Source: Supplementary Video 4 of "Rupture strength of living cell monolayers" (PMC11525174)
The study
The authors grow sheets of MDCK dog kidney epithelial cells between two test rods, digest away the collagen underneath so that the sheet hangs free, and study how it bears mechanical stress, whether from stretching or from the cells' own myosin contractility.

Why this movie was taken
It is the pretreatment stage of a drug control. A wild-type monolayer is incubated with blebbistatin (50 µM), a specific myosin inhibitor, for about 30 min, before calyculin, a broad phosphatase inhibitor used to raise contractility, is added in a separate movie. Only blebbistatin is present here, added at time 0, and no stretch is applied. Single panel, low-magnification bright-field microscopy (2x objective), no fluorescent marker; the monolayer is suspended between the two test rods. The printed clock, in seconds, runs from 0 to 1928 s. The methods state one image per second, but many frames in the file appear to be repeats. Scale bar 500 µm.

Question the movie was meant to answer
What, if anything, happens to the shape and integrity of the suspended monolayer while it is exposed to blebbistatin alone?

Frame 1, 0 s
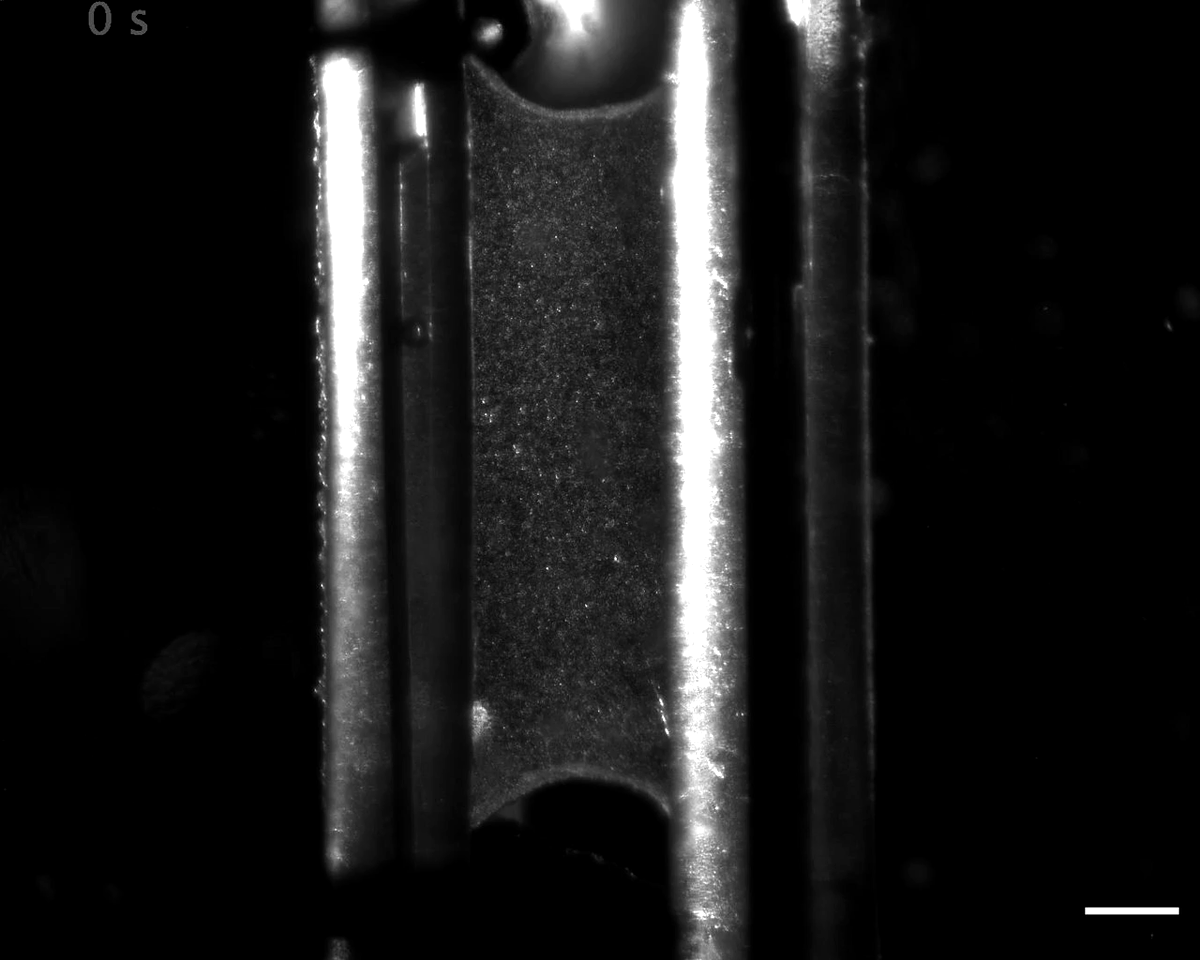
The tissue is a free-hanging sheet of MDCK epithelial cells, about 1 mm wide between the rods and 3.5 mm long, with no collagen left beneath it. Any load it carries must therefore pass from cell to cell. In epithelia generally, cadherin junctions couple neighbouring actin cortices and desmosomes couple keratin networks, while myosin II pulls on the cortical actin and holds the sheet under resting tension. The rods anchor two sides; the other two are free.

Blebbistatin traps myosin II in a weakly actin-bound state, so the motors should stop generating tension while junctions and keratin stay assembled. The experiment asks whether losing that pull alone alters the sheet's shape or continuity before calyculin is tried.

At drug addition the monolayer is intact: fine, cell-scale granularity runs unbroken from rod to rod, with no hole or detachment from either rod visible. Both free edges bow inward as smooth arcs, as expected of a sheet pulling on its own margins, although the original collagen drop could also have set that outline, so curvature alone does not measure tension. The brighter rim along each arc is probably thickened or curled marginal tissue. Individual junctions and myosin cannot be resolved here.

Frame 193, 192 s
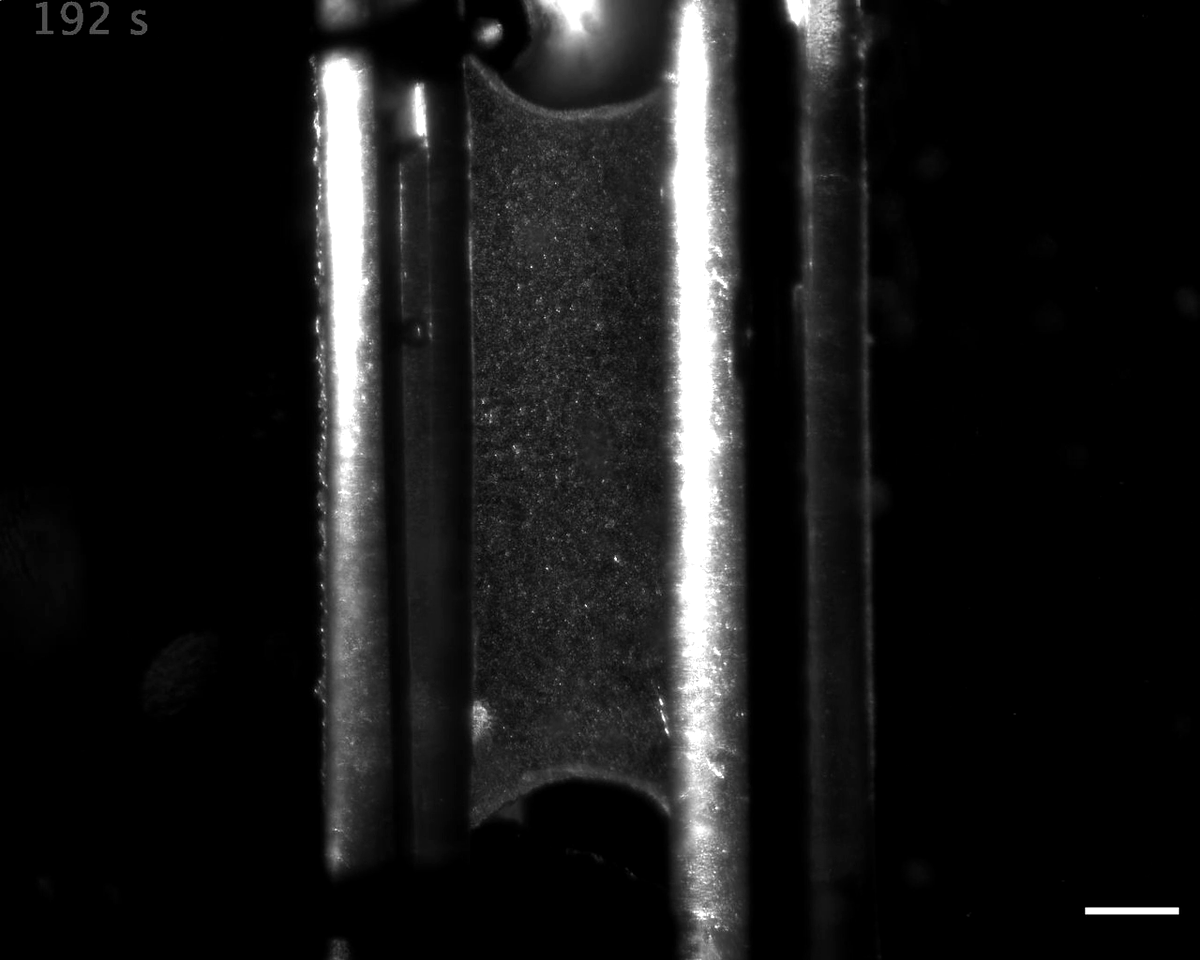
The monolayer did not visibly change during the first three minutes or so in blebbistatin. Both free margins keep the same arcs, the sheet stays attached along both rods, and no gap opens. The brightest granules, probably rounded or extruded cells or debris on the sheet, keep their places relative to one another, so the tissue is neither flowing nor shearing at this scale.

The drug is probably still entering cells and reaching myosin, so this stillness does not show that tension is unchanged. In other suspended epithelia, myosin inhibition lowers tension within minutes, but here the rods fix the sheet's width, so tension could fall without the sheet changing shape. The free margins or out-of-plane sagging would be the likeliest places for slack to show, and neither reveals any yet. What the movie does support is that the cell-cell contacts continue to hold the sheet together.

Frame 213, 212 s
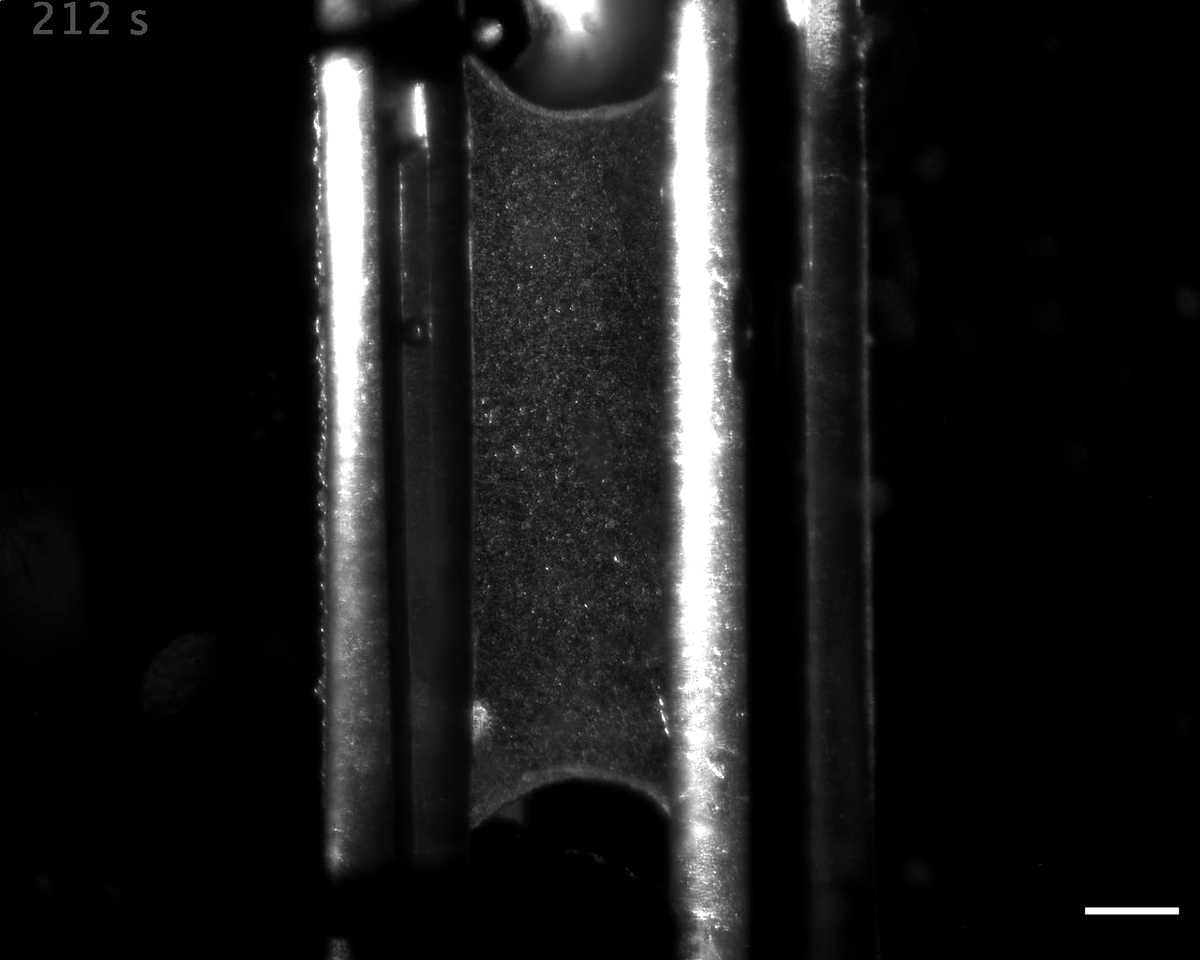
The monolayer held its shape over these 20 s: both free margins keep their arcs, the tissue stays joined to both rods, and the granules across the sheet keep their spacing. No tear starts at a margin or along a rod, where a suspended sheet might be expected to fail first.

This interval is short compared with the minutes over which blebbistatin usually softens epithelial tension, so it argues against a sudden loss of cohesion or an abrupt recoil, but says little about slow relaxation. Myosin activity may already be falling inside the cells. With the rod spacing fixed and the junctions and keratin network probably still intact, that loss need not move the tissue enough to show at this magnification.

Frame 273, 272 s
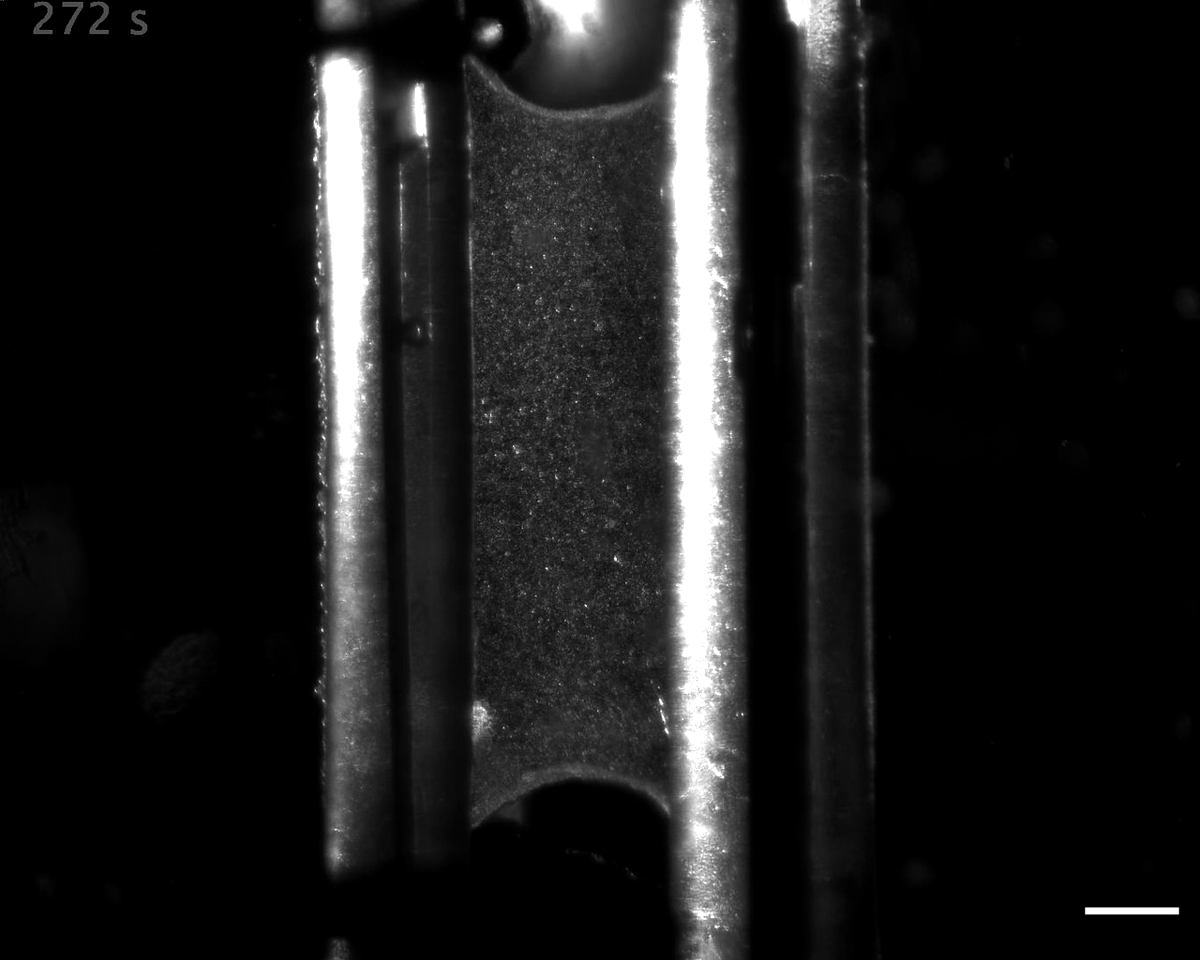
The monolayer again kept its shape over this minute, now four and a half minutes into blebbistatin. Both free margins hold the same arcs, the sheet stays joined to both rods, and the granules keep their spacing right up to the lower margin, so the tissue shows no resolvable retraction, spreading or tear.

The lower margin is informative because no rod holds it. If the inward bow depended entirely on continuing myosin pull, inhibition should eventually let it flatten or slacken, and it has not begun to. Either the drug has not yet disabled enough myosin, or passive elements, probably the cortical actin, keratin and junctions, together with the shape the sheet inherited from its collagen support, hold the outline without motor activity. The movie cannot separate these possibilities yet; an unchanged margin much later in the incubation would favour the second.

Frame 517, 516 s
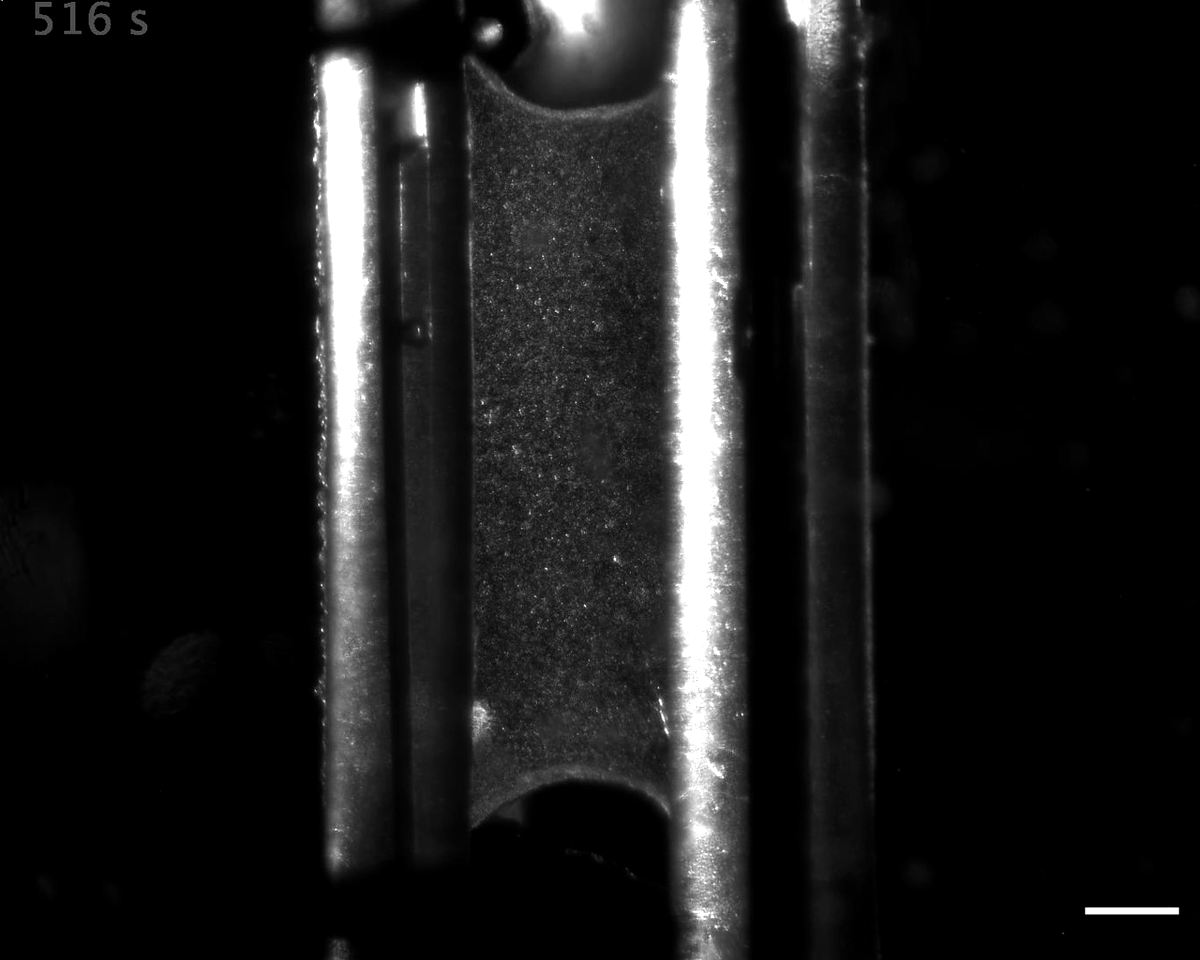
The monolayer remains continuous at about eight and a half minutes in blebbistatin, but it is no longer quite still. Over these four minutes the middles of both free margins edged outward by roughly 2-3 µm, and the cells in between shifted a few micrometres toward the darker rod. Both movements are smaller than one cell. The tissue stays attached along both rods, and no tear or retraction opens.

Outward movement is the direction expected if myosin pull along the rim and across the sheet were weakening, so this may be the start of a slow relaxation. In other epithelia blebbistatin lowers tension, and cadherin and desmosomal contacts, remaining actin and keratin probably keep the cells joined as it falls. Slow viscoelastic creep of a freshly suspended sheet could look the same.

Inhibition itself remains unmeasured: blue light, if present in the illumination, could inactivate some drug, and blebbistatin dissolves poorly above about 10 µM in water (PMC4886532), so the effective dose may be lower than added.

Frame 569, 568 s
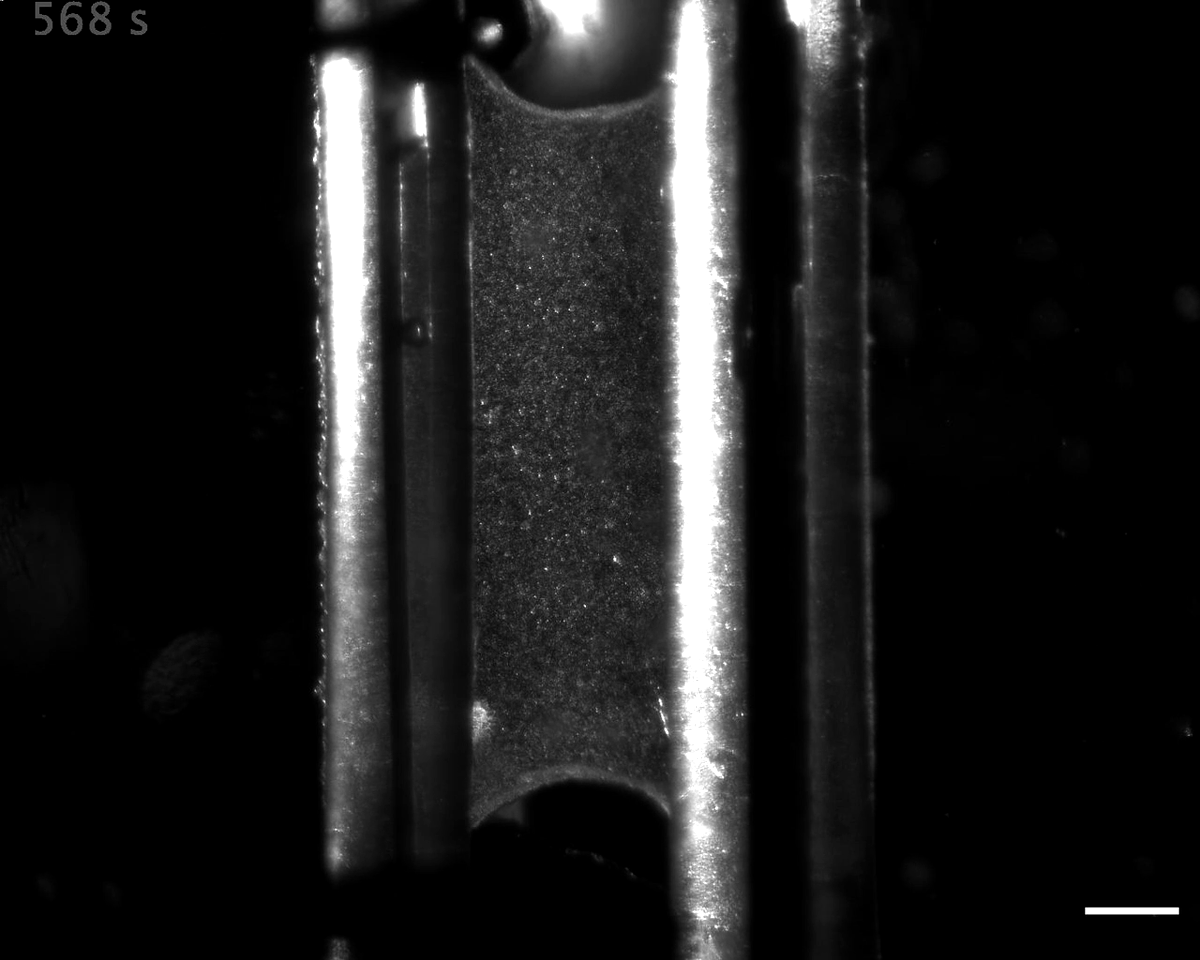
The monolayer did not visibly change over these 52 s, now about nine and a half minutes into blebbistatin. Both free margins keep their bow, the tissue stays joined to both rods, and the bright granules hold their positions, with no opening between cells and no brief twitch or recoil along the way. The granules also stay about as sharp as before, so the sheet shows no obvious sag out of the focal plane, although a slight sag would be hard to see at 2x.

The interval extends the case that the cells stay joined in the drug, but adds little about mechanism. Myosin pull has probably fallen, with junctions, keratin and the remaining actin cortex keeping the outline, yet neither tension nor motor activity is measured here. The later part of the incubation remains the better test for slow slackening.

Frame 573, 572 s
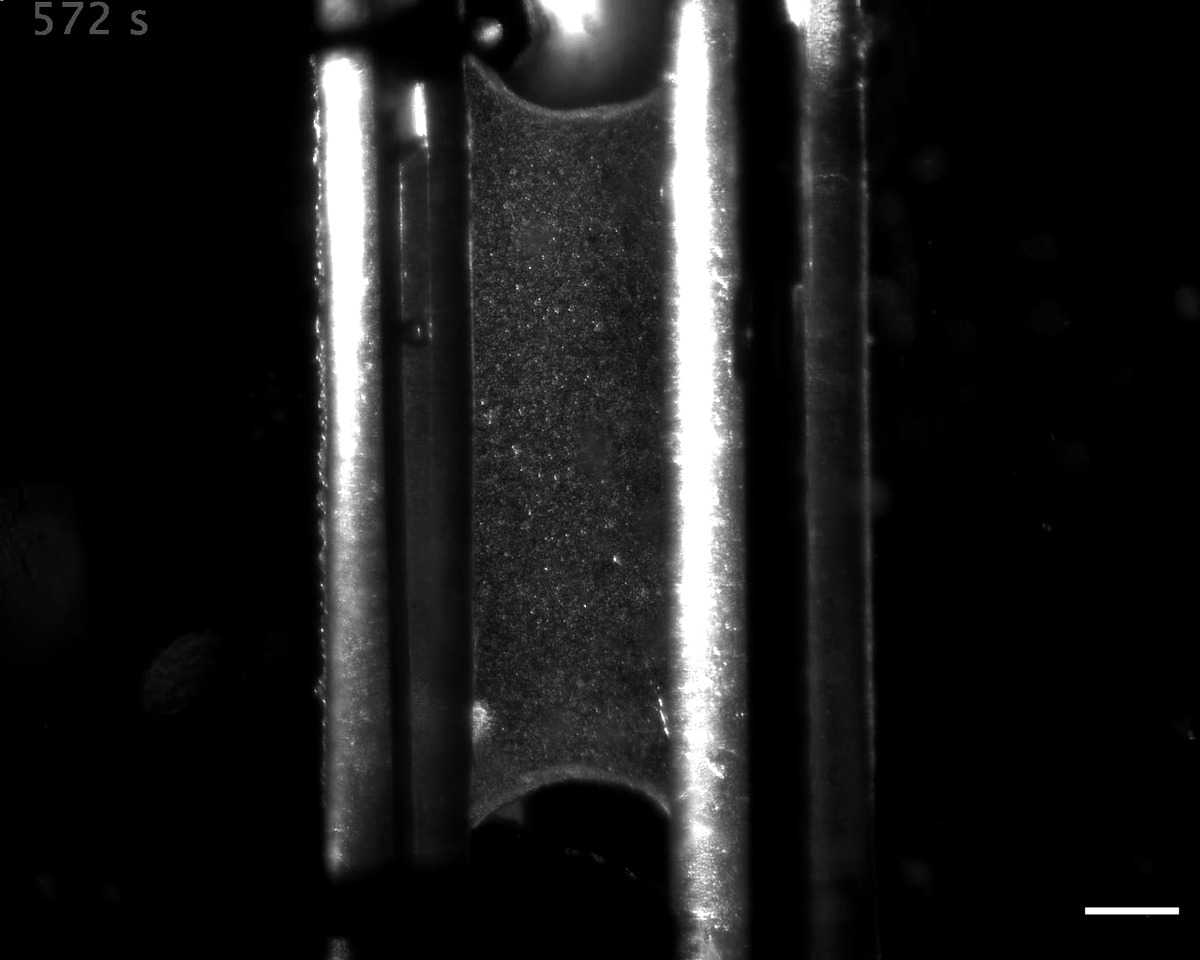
The monolayer did not visibly change over these 4 s. Its lower free margin keeps the same arc, the tissue beside it stays joined to both rods, and the bright granules keep their spacing, so no cell-cell contact gave way on a scale this magnification can show.

Four seconds is long enough to catch a tear or elastic recoil, which in epithelia generally begins within seconds of losing a load-bearing connection, and neither occurs. It is too short to reveal the slow slackening that gradual myosin inhibition might cause. The stillness therefore fits a sheet whose junctions, keratin and remaining actin cortex are probably holding a steady shape at fixed width, but it adds no new evidence on how far motor-driven tension has fallen.

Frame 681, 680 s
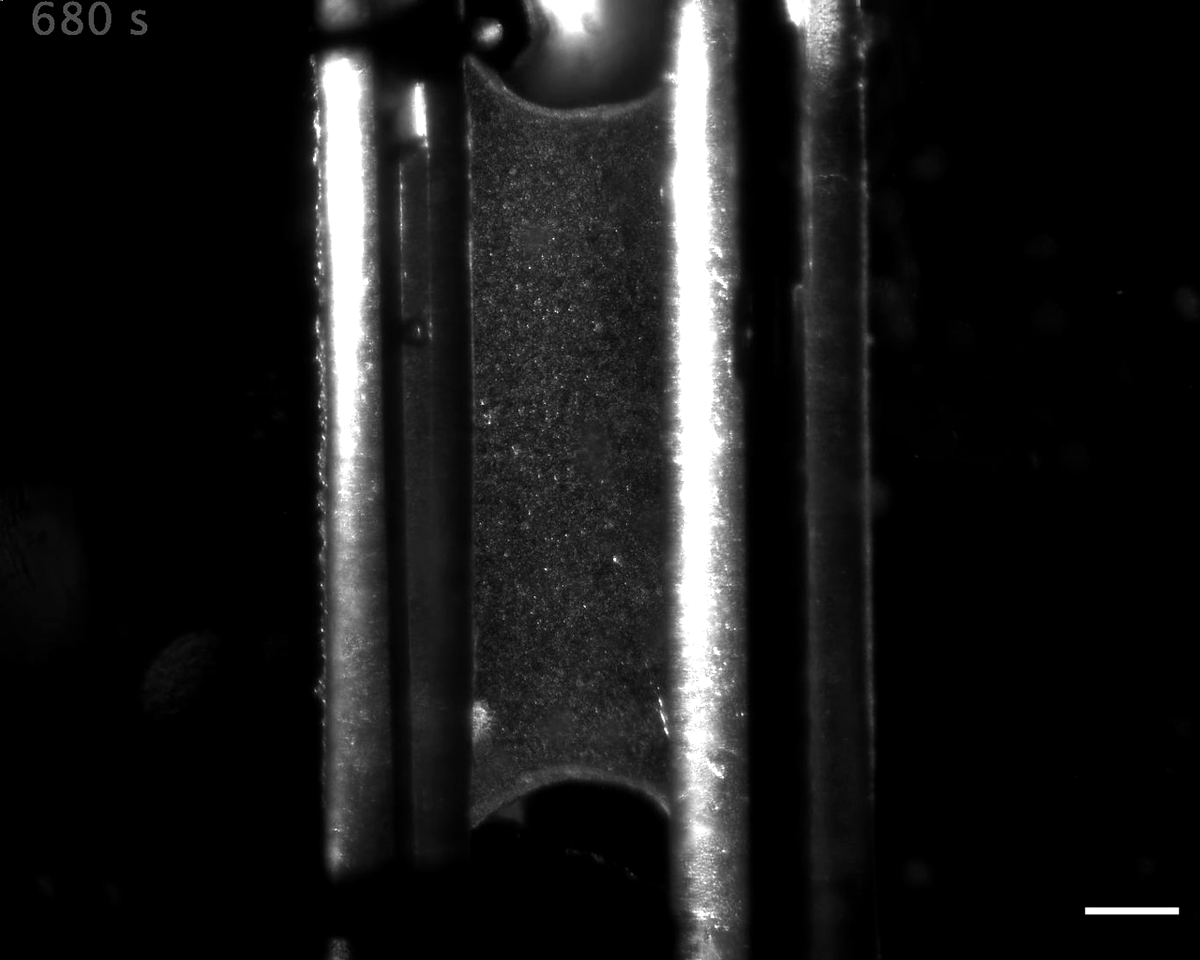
The monolayer changed very little over these 108 s, now just over eleven minutes into blebbistatin. Each free margin and the granules between them moved by about 1 µm or less, the tissue stays joined to both rods, and the cells neither pull apart nor slide past one another on a scale visible here.

Since drug addition the margins have eased outward by about 4-7 µm and the interior has shifted nearly 9 µm toward the darker rod. The small displacement therefore does not show that the outline is independent of myosin pull; it fits a sheet that is only beginning to relax, or is simply creeping. In MDCK monolayers attached to a collagen gel, blebbistatin roughly halves an apparent stiffness that reflects tissue tension (PMC4043320), so a fall in active tension is expected, but no force is measured here. Junctions, keratin and the remaining actin cortex probably preserve cohesion meanwhile.

